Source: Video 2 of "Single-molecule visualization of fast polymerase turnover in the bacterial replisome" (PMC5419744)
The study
The authors rebuild the Escherichia coli replisome from purified proteins in a microfluidic flow cell and follow fluorescent DNA polymerase III on single DNA molecules, to examine how the polymerase behaves during coupled leading and lagging strand synthesis. No cells are filmed.

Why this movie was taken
A circular M13 DNA template is tied to the surface by a biotinylated tail; as it is copied (rolling-circle replication), buffer flow stretches the product and the circle moves away from its anchor. Pol III* (holoenzyme without the sliding clamp) carries a SNAP-tagged alpha subunit labelled with a red dye (SNAP-Surface 649, shown magenta) or a green dye (Alexa Fluor 488, shown green). The two are mixed 1:1 at 0.3 nM total; a companion movie uses 6.7 nM. Overlap of the colours appears white. Near-TIRF imaging at 31°C, single panel. The printed clock runs from 0 to 59 sec. Not stated: scale, flow direction on screen, and which spot is the replisome.

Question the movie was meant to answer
How do the magenta and green signals on a single DNA molecule behave in position, colour and intensity over time at this polymerase concentration?

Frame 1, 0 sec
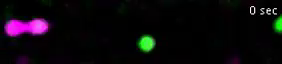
The system is the E. coli replisome copying a tethered M13 circle. DnaB helicase unwinds the duplex, primase lays down lagging-strand primers, and Pol III* synthesises both strands, held to the DNA by sliding clamps and to the helicase through the clamp loader's tau subunits. Each round of the circle adds to the tail, so an active replisome should travel away from its anchor with the flow. Because a Pol III* can hold up to three alpha subunits, one complex may carry several dyes of one kind.

The experiment asks whether a replisome keeps its polymerase or swaps it for one from solution. With two labels mixed 1:1, retention should preserve a spot's label, whereas exchange should replace or mix it; at only 0.3 nM, replacements should arrive slowly.

At this moment the bound polymerases are mostly segregated by label. Two neighbouring spots carry SNAP-Surface 649 Pol III*, joined by signal that may just be blur, and the one nearer the middle looks slightly paler, perhaps from a little Alexa 488. A separate spot and another at the field's edge are dominated by Alexa 488 Pol III*. One frame cannot tell moving replisomes from polymerases left on product DNA or stuck to the surface.

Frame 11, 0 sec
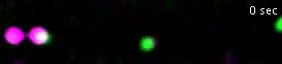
The mid-facing member of the pair now carries a clear Alexa 488 signal alongside its SNAP-Surface 649 polymerase. It pales first, then turns white on the side toward the middle within the first clock second, while its partner stays SNAP-Surface 649 only. The original label persists, so this looks like a Pol III* joining rather than one replacing another. It may be a second polymerase waiting at or near the fork. The two labels are slightly offset, so it could also sit on nearby DNA, or the DNA may have moved between exposures of the two dyes. One frame cannot show that it stays.

The pair shifts sideways and back together, while the Alexa 488-only spots barely move. That would fit two polymerases on one flexible tethered DNA, though jitter in one colour channel could look similar. The signal between them has thinned, favouring blur over a continuous line of polymerases. Neither spot shows steady advance along the DNA yet.

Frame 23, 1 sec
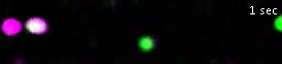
The replisome or nearby DNA now holds both polymerase labels together: the Alexa 488 Pol III* that appeared beside the SNAP-Surface 649 polymerase persists to the 1 sec mark, and the original label is not lost. This favours stable joining over a brief encounter or a completed swap, although overlap cannot show whether the newcomer is synthesising DNA. The small offset between labels shrinks and then reverses side, so it more likely reflects DNA fluctuating between exposures than two fixed sites. Whiteness rises and falls along the way, so it does not count further arrivals.

The pair drifts sideways together with nearly constant spacing, and its Alexa 488 signal travels too while the lone Alexa 488 spots barely move. That weakens the earlier idea of jitter in one colour channel and supports two sites on one flexible tethered DNA. The partner stays SNAP-Surface 649 only, so nothing visible has exchanged there. The interval is too short to separate forward synthesis from this wobble.

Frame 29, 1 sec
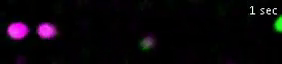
The mid-facing member of the pair loses most of its Alexa 488 signal while keeping its SNAP-Surface 649 polymerase, fading from white through pink to nearly SNAP-Surface 649 only. My earlier preference for stable joining now looks too strong: the second Pol III* may have bound only briefly and left without displacing the resident. Bleaching or blinking of Alexa 488 would look the same. The Alexa 488 spot at the field's edge stays bright, so a general loss of excitation is unlikely.

The lone central Alexa 488 spot also dims, mostly at the end, leaving weak signal from both labels. A faint SNAP-Surface 649 fringe was already there, so this may be unmasking rather than a new arrival. Dissociation or bleaching could explain the loss.

The pair wavers, ending nearer the middle with slightly wider spacing. That fits fluctuating or stretching DNA; lengthening by synthesis would need a sustained trend.

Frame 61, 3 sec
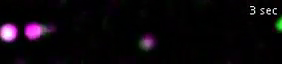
A polymerase site is separating from the mid-facing member of the pair. Alexa 488 Pol III* brightens there around 2 sec, mostly on the side toward the middle, then fades. As the SNAP-Surface 649 spot moves off, a faint mixed-label tail stays behind near where that signal was. The second polymerase was therefore probably on nearby product DNA or the surface rather than inside the same replisome, so its fading need not mean it left a fork.

The outer partner, previously SNAP-Surface 649 only, gains Alexa 488 at about 2 sec and keeps it, with fluctuations, until its core turns white at 3 sec. A second Pol III* has probably joined there without displacing the resident.

The pair swings back and forth along its axis many times, ending farther from the middle, while the lone spots stay put. Its spacing wobbles around a constant value, so tethered DNA is moving but nothing shows lengthening between the two sites. The central spot holds both labels, with SNAP-Surface 649 slightly stronger, so arrival is now possible alongside unmasking.

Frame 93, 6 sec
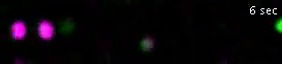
A faint polymerase site now pulls away from the mid-facing SNAP-Surface 649 spot, emerging from its edge at 3 sec and standing clear by about 5 to 6 sec. It moves along the pair's axis toward the middle, roughly twice as far as the pair itself, while the central spot stays put. This rules out my earlier suggestion of surface sticking. It could be a replisome carried outward as its product lengthens, but DNA slackening and stretching could produce the same few seconds of separation. Its label is weak and flickers between mixed and mostly Alexa 488, so it does not show exchange.

The outer partner loses its white core by about 4 sec and remains SNAP-Surface 649 dominated. The apparent joining was therefore short-lived, through dissociation, blinking or bleaching, and the resident was not displaced. The pair drifts toward the middle with wobble and little net change in spacing.

The central spot loses some SNAP-Surface 649 after 5 sec, leaving faint mixed signal; departure and bleaching look identical here.

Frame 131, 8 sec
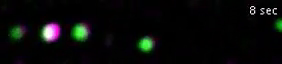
Pol III* labelled with Alexa 488 now loads at several sites, and one site gives the first plausible polymerase exchange. The outer partner holds SNAP-Surface 649 until past 7 sec, pales at about 8 sec, then keeps only weak Alexa 488. Because the new label overlaps the old before the old is lost, the newcomer may have bound first and then replaced the resident, although bleaching of SNAP-Surface 649 beside a new arrival would look the same.

The mid-facing partner gains Alexa 488 yet keeps its SNAP-Surface 649, so it is joined rather than swapped. The leading site brightens earlier, from about 6.5 sec, with dips, and from about 7 sec SNAP-Surface 649 appears on its forward side, so it now carries both labels with Alexa 488 dominant. The central spot turns strongly Alexa 488 only at the end. The edge spot dims over the same seconds, arguing against a general excitation rise.

The leading site moves on toward the middle and both gaps along the row widen. Synthesis could do this, but so could DNA stretching in the flow.

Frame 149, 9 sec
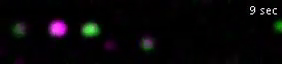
The mid-facing partner sheds its Alexa 488 signal within about half a second, going from white through pink to SNAP-Surface 649 only, and stays that way. The second Pol III* probably visited briefly without displacing the resident, though Alexa 488 blinking or bleaching would look the same. At the outer partner, the strong SNAP-Surface 649 signal does not return, which weakens blinking as the explanation. The Alexa 488 signal there also fades, leaving a faint mixed spot, so exchange remains only plausible.

The leading site dims and smears as the row lurches toward the middle, then recovers. DNA moving during exposure, or away from the surface, explains this better than departure and rebinding. Net displacement increases from outer to leading site, as expected for one tether anchored on the outer side, but the back-and-forth still hides any synthesis.

The central spot abruptly loses most of its Alexa 488 at the end, revealing weak SNAP-Surface 649. A separate faint SNAP-Surface 649 signal strengthens between it and the leading site, possibly a new binding.

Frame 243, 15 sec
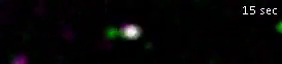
The leading site now looks like the best candidate for the replisome, and Pol III* carrying the other label has probably joined it. It advances steadily at roughly half a spot width per second, and its distance from the mid-facing site nearly doubles while that site moves much less. This sustained trend strengthens the case for synthesis over simple wobble, although uneven stretching of the tether remains possible.

The leading site loses its earlier SNAP-Surface 649 contribution by about 11 sec and is then essentially Alexa 488 only. It dims and smears near 13 sec, then draws out into two Alexa 488 signals from about 14. Late in second 15 SNAP-Surface 649 appears abruptly on the front one alone, leaving an Alexa 488 spot trailing behind a bright two-label front. SNAP-Surface 649 polymerase probably bound the front while Alexa 488 polymerase remained on product DNA behind. Overlap shows joining, not completed exchange.

The mid-facing site keeps its SNAP-Surface 649 until late in second 12, falls in steps through 13 and 14, then fades almost completely without lasting replacement; the outer partner disappears by about 13. The central spot brightens in SNAP-Surface 649 around 14 to 15 sec, then nearly vanishes. Dissociation or bleaching could explain these losses. A separate SNAP-Surface 649 site strengthens off the row.

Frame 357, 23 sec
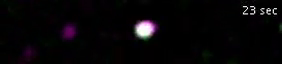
The leading site stops advancing and now appears to hold both Pol III* labels together rather than completing a swap. It moves on until about 18 sec, then wobbles about one place to 23, with a brief forward excursion at 22 that reverses. Its distance from the site behind, which had been growing steadily, levels off at the same time. The fork may have paused. Alternatively, these polymerases may have been left on product DNA while an unlabelled fork went on, so the bright spot is a weaker candidate replisome than before.

The label balance shifts without lasting exchange: Alexa 488 is the stronger at 18 sec, SNAP-Surface 649 at 21 to 22 sec, and both are bright at 23 sec. Arrivals and departures, blinking or DNA movement could cause this. The final brightening probably means additional polymerase, although DNA moving closer to the surface could brighten both labels. The edge spot fades in Alexa 488, arguing against a general excitation rise.

The trailing Alexa 488 polymerase drops abruptly at 16 sec and is gone by 18, through dissociation or bleaching. A SNAP-Surface 649 polymerase strengthens behind the bright spot around 20 sec, where the mid-facing site had faded. That place on the DNA has probably been reoccupied, and it moves with the bright spot as one tether.

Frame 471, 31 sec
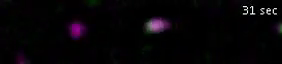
The bright leading site sheds much of its polymerase signal but keeps both labels, so the 23 sec peak was probably a temporary surplus of Pol III*. The spot stays white to 24 sec. Alexa 488 then falls more than SNAP-Surface 649, leaving a pink spot by 28 sec, and both are weak by 31 sec. Release of extra polymerases would produce this loss without a completed swap; bleaching, or DNA lifting from the surface, could too. The trailing SNAP-Surface 649 polymerase brightens slightly meanwhile, arguing against a general loss in that channel, and it gains no lasting Alexa 488.

An Alexa 488 fringe lies behind the leading site at 26 and 29 sec but ahead of it at 27, so DNA moving between exposures explains it better than a separate polymerase.

Both sites move back and forth together, ending slightly farther along, but the near-standstill continues. Their spacing changes by only a few percent in eight seconds, where it had multiplied several-fold before 18 sec. Either the fork is paused, or this spot sits on product DNA and no longer marks the fork.

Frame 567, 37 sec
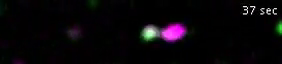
The polymerases at the leading site now separate into two places on the DNA: SNAP-Surface 649 Pol III* at the front and, behind, a site carrying both labels. The signal stretches at 32 sec, bunches into a bright white mass at 33 to 34, then stretches again and splits by 37. Until 36 sec Alexa 488 lies mainly behind, so my reading of one complex holding both, with the rear fringe only DNA movement, now looks wrong for at least part of this signal. By 37 the rear site has lost much of its Alexa 488, apart from one flash at the end, and a faint Alexa 488 fringe also lies ahead of the front.

The front spot pulls ahead while the rear one keeps nearly its earlier distance from the trailing site. After the long standstill, synthesis at a leading fork that leaves polymerases on product DNA would do this; other work with this assay reports Pol III* retained behind the fork at the ends of completed Okazaki fragments (PMC6486552). Local stretching remains possible. The front's strong signal suggests added SNAP-Surface 649 Pol III*; whether it displaced an Alexa 488 resident is unclear.

The trailing polymerase fades by 33 to 34 sec, leaving weak mixed signal, through dissociation or bleaching. Off the row, an Alexa 488 polymerase binds for little more than a second at 35 sec, where a faint SNAP-Surface 649 signal appeared earlier, so that place is probably a sticky spot off this tether.

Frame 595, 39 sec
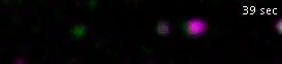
The front site, still the best candidate replisome, keeps its SNAP-Surface 649 Pol III* while pulling farther from the polymerase behind it. That gap widens progressively, by roughly a third, while the gap between the rear and trailing sites stays constant until the last moment. Uniform stretching would widen both proportionally, so synthesis at the front remains plausible. The final lurch carries the rear and trailing sites forward too and opens both gaps, so that last part of the gain is stretching. The Alexa 488 fringe behind the front site at 39 sec could reflect that rapid motion.

The rear site loses its Alexa 488 within 37 sec but keeps the SNAP-Surface 649 it already carried through 38, before falling to weak mixed signal. One polymerase probably left a two-label site, or its dye bleached or blinked; nothing shows a replacement.

At the trailing site, Alexa 488 Pol III* brightens through 38 sec, then weakens. This probably refills a site on product DNA vacated seconds earlier. The edge spot gains SNAP-Surface 649 by 38 sec and keeps it.

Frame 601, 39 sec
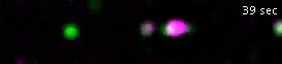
The tethered DNA recoils toward its anchor, and this reversal weakens the case for synthesis from the last forward lurch. All three sites slide back, the front one farthest and the trailing one least, as expected for one elastic tether. The front gap shrinks by about 15% and the rear gap by about 10%, so the front segment seems to stretch more easily than I assumed. Part of its earlier widening was therefore reversible stretch.

The front SNAP-Surface 649 Pol III* smears along the DNA axis during the recoil, then becomes compact and brighter. The rear and trailing sites recover or brighten too, which fits DNA settling nearer the surface better than simultaneous new binding. The trailing Alexa 488 polymerase probably never left when it weakened.

Alexa 488 signal stays behind the front site although motion has reversed, so it probably marks a second polymerase close behind or beside the resident rather than pure motion lag. A fainter fringe ahead at the end keeps this uncertain. No exchange is visible.

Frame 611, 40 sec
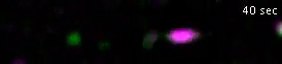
The tethered DNA swings sideways as one unit, which strengthens the case that all three sites share one molecule. The front, rear and trailing polymerases swing back and forth together across the row's axis, while the edge spot and the off-row SNAP-Surface 649 spot show no such swing. Along the axis, their advance partly reverses. The front gap stays nearly constant, then widens by about 10% only with the final swing, so it does not yet show synthesis.

The front site keeps its SNAP-Surface 649 Pol III* throughout. Alexa 488 overlap falls, rises to a nearly white core, then almost vanishes by 40 sec. A second Pol III* may have left without displacing the resident, but a loss this recent could also be blinking or DNA motion, so my inference of a partner close behind remains unproven.

The rear site smears and dims during two swings to the same side, recovering between them, which fits DNA movement rather than repeated unbinding. The trailing Alexa 488 signal stays weaker late on, perhaps from bleaching or partial loss.

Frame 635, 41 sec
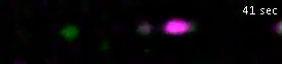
The front site keeps its SNAP-Surface 649 Pol III* throughout, so no polymerase exchange shows here. It dims and smears around the turn into second 41, then regains full brightness while still in place, which fits tethered DNA moving during exposure or away from the surface better than unbinding and rebinding.

The three polymerases still swing and shift together, ending slightly nearer the anchor. The front gap wavers but ends essentially unchanged: the previous 10% widening is held but does not grow, and synthesis is not resolved.

A weak Alexa 488 fringe now lies mostly ahead of the front site, whereas at the rear site Alexa 488 lies behind at times. Opposite offsets argue against a single channel shift, but my earlier placement of a second polymerase behind the resident now looks unsafe.

Two faint sites beside the row flicker without swinging, so they are probably polymerases on the surface or on other DNA. They sit where the off-row polymerase bound at 35 sec and where the lone central spot was in the first seconds, so the same places seem to capture polymerase repeatedly. One may have contributed to the rear site's apparent sideways smearing.

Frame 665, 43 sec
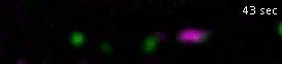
Alexa 488 Pol III* appears ahead of the front SNAP-Surface 649 polymerase, so that resident may not be the farthest polymerase on the DNA. The Alexa 488 signal stands apart as a faint patch in second 42, then merges into a pale leading edge by 43. It stays ahead while the DNA moves forward and back, which suits a second bound polymerase better than motion lag. The separation is brief, however, so a passing molecule is possible. The SNAP-Surface 649 signal dims late but stays dominant, so no swap is shown; partial loss, bleaching or DNA lifting could explain the dimming.

The strong late Alexa 488 signal beside the rear site does not swing with the row and lies where the lone central spot sat in the opening seconds. Polymerase has therefore probably rebound a fixed place on the surface or on other DNA, not this tether. The tethered rear site seems to retain only weak SNAP-Surface 649.

The row shifts forward unevenly, with little net change in the front gap, so synthesis remains unresolved. The stationary edge spot turns Alexa 488-rich at the end, possibly through exchange, though its labels fluctuate beforehand.

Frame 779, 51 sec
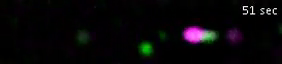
My candidate replisome is no longer the foremost polymerase. Immediately ahead of its SNAP-Surface 649 site lies a neighbour whose label varies: at 45 sec Alexa 488 is flanked by a second SNAP-Surface 649 signal farther on, and by 51 the neighbour is Alexa 488-rich. A weak polymerase site farther forward still is seen from 46 sec and is mainly SNAP-Surface 649 by 51. The foremost site moves back and forth with the row at roughly constant distance, so it probably shares the DNA; the fork may be there, with the brighter sites on product behind it. Constant spacing gives no sign of synthesis between them.

The bright SNAP-Surface 649 site gains signal, probably through added Pol III*. Alexa 488 overlaps it to near white at 48 sec and is largely gone by 50, so joining without lasting exchange fits best, though DNA motion could contribute.

The rear site goes from weak SNAP-Surface 649 to weak Alexa 488 by 46 sec, possibly exchange. An Alexa 488 flash beside it at 50 sec lasts a single frame and coincides with another away from the row, so it was more likely a passing molecule than a polymerase visit. The trailing site loses most Alexa 488, through departure or bleaching. The off-row Alexa 488 spot stays put, as expected for polymerase not on this tether.

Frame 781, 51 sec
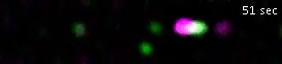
The tethered DNA recoils toward its anchor and swings sideways as one molecule, and this strengthens the case that the weak foremost polymerase sits on the same DNA. Sideways, all the row's sites shift by nearly the same amount. Along the axis, the shift grows from the trailing site to the foremost, about threefold, as expected for an elastic tether. The off-row Alexa 488 and edge spots stay put. The gap to the foremost site shrinks by several percent, so this is slackening and says nothing about synthesis.

The Alexa 488 Pol III* just ahead of the bright SNAP-Surface 649 site brightens, and the junction between them turns white. The two labels remain offset and the SNAP-Surface 649 polymerase stays bright, so this is probably two adjacent polymerases overlapping optically, not a swap. The rear site's Alexa 488 also recovers while the off-row spot does not brighten, so DNA settling nearer the surface may explain both gains, though new binding is possible. The rear site's fading at 51 sec may therefore not have been a departure.

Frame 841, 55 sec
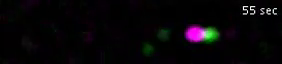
The tethered DNA is held nearly still in its displaced, recoiled position until early in second 55, then springs back. While held, the trailing site jitters along the axis several-fold less than before, the row stays about half a spot width to one side, and several weak sites shine brighter. The DNA has probably settled against or briefly stuck to the surface, although a flow disturbance could contribute. The distance from the bright site to the foremost one shows no sustained growth meanwhile, so synthesis is not visible here.

The bright SNAP-Surface 649 Pol III* again outlasts an Alexa 488 visitor without being replaced. At 52 sec its core pales while the Alexa 488 neighbour just ahead dims but stays separate, so optical overlap of two adjacent sites, my last reading, does not explain everything. A second Pol III* may have joined the resident's site briefly, or the neighbour's DNA may have moved between exposures. The pallor spreads along the pair at 53, gathers at the front at 54, then clears, leaving two distinct, side-by-side polymerases by 55.

The foremost site loses most of its SNAP-Surface 649 by 52 sec and is barely visible by 55, without lasting replacement. Dissociation or bleaching could cause this, and the fork's location remains uncertain. The trailing site fades at 53 sec even though the DNA is still held, so motion does not explain that loss, and it is hard to identify at 55.

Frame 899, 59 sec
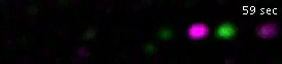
The DNA between the three front polymerase sites lengthens, and this time the change outlasts the recoil. The gap between the bright SNAP-Surface 649 Pol III* and its Alexa 488 neighbour roughly doubles by 58 sec, then holds to 59 as the row slides back, while the rear gap returns almost to its starting value. The distance to the foremost site grows by about 70% and is still growing at the end. Uniform stretching does not explain that.

Synthesis at a fork near the foremost site is now plausible. It would lengthen only the DNA nearest the fork directly, but the added product also adds drag, which could pull straight the still slack stretches just behind, so more than one gap can open. Filling compact single-stranded product, or releasing a loop, could do so too. Because the lengthening begins soon after the DNA was released, slack held back during that pause remains a possible source.

The foremost site regains SNAP-Surface 649 with some overlapping Alexa 488, probably by rebinding or by settling nearer the surface; its earlier fading may not have been a loss. The Alexa 488 neighbour pales around 56 sec while clearly separate, then is Alexa 488-dominated again. A SNAP-Surface 649 polymerase may have visited, but neither bright site is replaced by the end.

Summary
The purified E. coli replisome copies a tethered M13 circle: DnaB opens the duplex, Pol III* extends both strands, and flow stretches the growing tail. Pol III* molecules first sit at a few mostly single-label sites (0 sec). A weak, mainly Alexa 488 site separates from the pair by 6 sec and leads the row. It advances steadily, about half a spot width per second, until about 18 sec, gaining SNAP-Surface 649 late in second 15. It then almost stands still to 31 sec. From 32 sec SNAP-Surface 649 polymerase pulls ahead, and the two-label site left behind keeps its spacing from the trailing site to the end. A new foremost site appears from 46 sec and moves away after 55, so by 59 sec several polymerases lie along the DNA.

Elastic swings hide synthesis from second to second. Across the whole movie the foremost signal moves in bursts separated by standstills, at 18 to 31 sec and again before 55. I now think ongoing synthesis is probable, with polymerases left on product DNA. The standstills could be fork pauses, or times when the labelled spot was no longer at the fork.

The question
The movie answers this partly. At 0.3 nM the two labels often stay distinguishable along one tether, whereas the leading spot in the 6.7 nM companion carries both through most of its run. Intensity fluctuates over seconds. The leading signal goes from Alexa 488 (6 sec) through a weak mixture (7 to 10 sec) back to Alexa 488 (11 to 15 sec), then holds both labels in shifting balance (16 to 31 sec), and is mainly SNAP-Surface 649 at 59 sec. This fits infrequent joining and replacement from solution. The best single swap, at about 8 sec, lies outside the leading site, and its new label lasted about 4 to 5 sec. Several visitors left the resident label in place (1, 9 and 50 sec). Bleaching, blinking, DNA motion and neighbouring polymerases prevent a firm count of exchanges at the fork.

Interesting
First, the long standstill begins about two seconds after SNAP-Surface 649 polymerase joins the leading Alexa 488 site. Polymerase arrival could accompany a pause; pausing and Pol III* exchange have both been reported for this replisome in vitro (PMC11253446). I am sure of the timing, unsure of any link, since one event could be coincidence. Tracking labelled DnaB and stained DNA alongside Pol III* would show whether the fork itself stopped.

Second, polymerases remain behind the front at fixed spacing: the trailing and rear sites keep nearly the same separation from 18 to 59 sec while their labels come and go. This fits Pol III* held at the ends of completed Okazaki fragments, as reported for this assay (PMC6486552), with some places reoccupied. I am fairly sure they share the tether, less sure what holds them. Labelling clamps, or varying primase to change Okazaki fragment length, should alter the spacing if so.

Third, stretches of DNA near the front lengthen for several seconds and then keep their length. This happens between the first sites before 14 sec and behind the front at 36 to 40 sec; lengthening starts again after 55. Growing drag may pull each new stretch taut, or gap filling may convert compact single-stranded DNA into longer duplex. My confidence in the cause is low. Labelled SSB, and repeats with changed flow or withheld nucleotides, could separate these.

